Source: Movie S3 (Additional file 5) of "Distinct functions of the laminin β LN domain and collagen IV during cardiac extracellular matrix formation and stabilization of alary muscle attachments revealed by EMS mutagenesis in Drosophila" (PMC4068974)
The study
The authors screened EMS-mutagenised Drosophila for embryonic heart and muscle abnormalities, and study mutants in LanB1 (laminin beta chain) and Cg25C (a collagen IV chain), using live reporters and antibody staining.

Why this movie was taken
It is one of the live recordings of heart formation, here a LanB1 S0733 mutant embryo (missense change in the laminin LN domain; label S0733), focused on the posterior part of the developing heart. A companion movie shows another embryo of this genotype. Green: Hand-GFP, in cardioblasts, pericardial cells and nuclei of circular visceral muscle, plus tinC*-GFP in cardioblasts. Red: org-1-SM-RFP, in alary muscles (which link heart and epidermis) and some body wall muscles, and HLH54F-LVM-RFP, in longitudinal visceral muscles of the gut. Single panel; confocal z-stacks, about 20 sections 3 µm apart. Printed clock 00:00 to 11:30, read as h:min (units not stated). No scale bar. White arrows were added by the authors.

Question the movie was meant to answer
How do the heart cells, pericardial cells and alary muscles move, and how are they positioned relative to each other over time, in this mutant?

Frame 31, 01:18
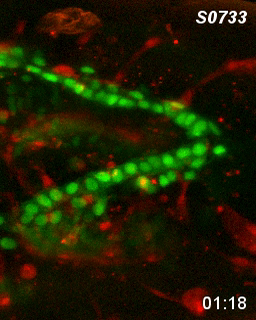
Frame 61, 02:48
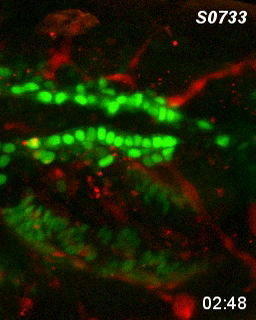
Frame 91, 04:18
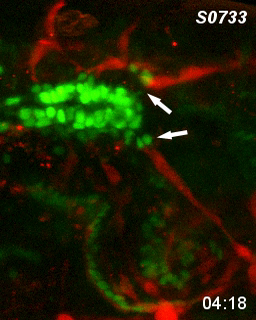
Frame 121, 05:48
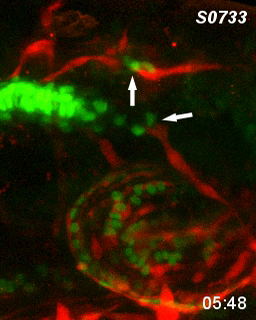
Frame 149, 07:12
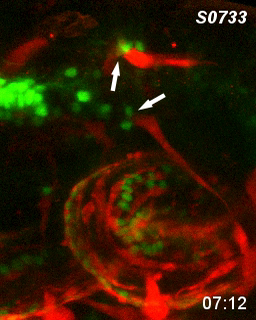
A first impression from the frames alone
The heart withdraws forward for about five hours, then nearly stops. Frames: from about 02:15 to 07:20 the rear of the heart moves many cell widths forward, while the lateral ends of the rear alary muscles and the rounded gut shift much less. Afterward it moves forward by under a cell width until the large jerks. Inference: this is slow, sustained and self-limiting, so it looks like relaxation or active shortening of a tissue released at its rear rather than embryo drift. The force could come from cardioblast compaction, anterior alary muscles or anterior attachments. It starts before the first clear lateral gap at about 03:42, so detachment could be a consequence of withdrawal rather than its cause.

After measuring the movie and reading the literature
Laminin-mutant fly heart shortens forward from its rear
In three of three filmed fly embryos with faulty laminin, but not in the one normal embryo, the rear of the forming heart slid forward for hours as the heart shortened, even in the one embryo that lacked the heart's side muscles.

What cannot be tested comes first: there is no film of org-1 alone, no cutting experiment and only one wild-type film. And a direct check of whether withdrawal precedes alary detachment came out clean in only one of three muscles.

The movement itself is real. In this laminin mutant the rear tip holds still for over two hours, then moves about 166 pixels forward between about 02:15 and 07:15, and nearly stops. A body-wall muscle moves 41 pixels and the lower rear alary anchor 9, so drift is a minor part. The heart withdraws in three of three mutant embryos (two S0733, one org-1; S0733) and not in the one wild type.

In the two whole-heart mutant movies the rear part shortens by about 40%, while the front part changes by 10% or less. In the main movie the later motion is largely block-like within the view, so compaction there is inferred from the other two.

The one embryo without alary muscles still withdraws about 100 pixels. This makes a pull by anterior alary muscles unlikely, with the missing single-mutant control. Strong body movements are not detected at onset in any of the three mutant movies, though brief twitches would be missed.

On order: for the upper muscle in the main movie the tip starts moving at frames 52-59 and the gap opens at 76-87. In Movie S2 a space of 17-24 pixels exists before the tip moves at frames 80-91, then widens. The lower muscle in the main movie is unreadable. Wild-type gaps stay at 0-9 pixels. So the first reader's suggestion that detachment may follow withdrawal is allowed and has one clean case.

The abrupt stop is seen only here. Steady speed followed by a stop does not suggest passive relaxation, and the apparent early burst is partly produced by nuclei separating behind the tip. Tension and the source of force are untested.

The source paper reports the core: retraction from the posterior end, lost rear anchorage, shortening and denser cardiomyocytes. In the parts I read it gives no rate, does not order withdrawal before the alary gap, and does not remark that the embryo without alary muscles shortens.

So this is a true observation already in its source. The remainder is small: independence from alary muscles in one embryo, and timing. Filming org-1 alone and cutting the rear tip before 02:15 would decide it.

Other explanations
1. Embryo or epidermal drift as the whole cause (under 5%): the body-wall base moves 41 px against 166 for the heart; in Movie S2 well-tracked lateral rear landmarks move up to about 18 px against 122. Double-mutant surface dots do not test this, since many sit at exactly 0 and may not be epidermal.
2. Anterior alary muscles pull the heart forward (about 10%): 1 of 1 embryo without them still withdraws; org-1 loss alone not filmed.
3. Alary detachment comes first and causes withdrawal (about 15%): against it, one clean muscle and the double mutant; for it, Movie S2 shows a 17-24 px space before withdrawal, though pericardial cells and oblique view may account for it.
4. Onset of muscle contraction is the trigger, as the text words it (about 10%): no strong jerks at onset in 3 of 3 mutant movies, but one frame per 3 min misses twitches and the index is confounded by drift in wild type.
5. Push by the reshaping gut (about 10%): overlaps in time; wild-type gut reshapes without withdrawal.

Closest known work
PMC4068974 (opened, the source) is the nearest: same withdrawal, shortening, loss of rear anchorage and denser cardiomyocytes. Left as new: the rate, an onset before strong movement, one clean case of withdrawal before the alary gap, and shortening without alary muscles in one embryo. PMC10822924 (passages opened): cites the source for alary detachment and heart collapse on Pericardin loss; the passages returned do not mention shortening. PMC5936059 (passages opened): larval lumen collapse and nephrocyte detachment in Pericardin mutants, not embryonic withdrawal. PMC7259718 (abstract only): CAP in heart tube formation. Search covered open titles and abstracts only.

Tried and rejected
Against the reading: the plateau repeats in 0 of 2 mutant movies; the order test is clean in 1 of 3 muscles, ambiguous in Movie S2, unreadable for main lower; late motion in the main movie is block-like; the body wall itself moves 41 px.
Rejected as evidence: fast initial recoil (tip definition changes); wild-type flow tracers (tube sways); Movie S2 front-end tracking (jumps); motionless red dots in the double mutant; small-template lists in a check (mis-tracks); wild-type jerk counts (drift). In a check the "upper small AM end" and "blob" tracks are mislocated (a fixed speck, and a nearby muscle).

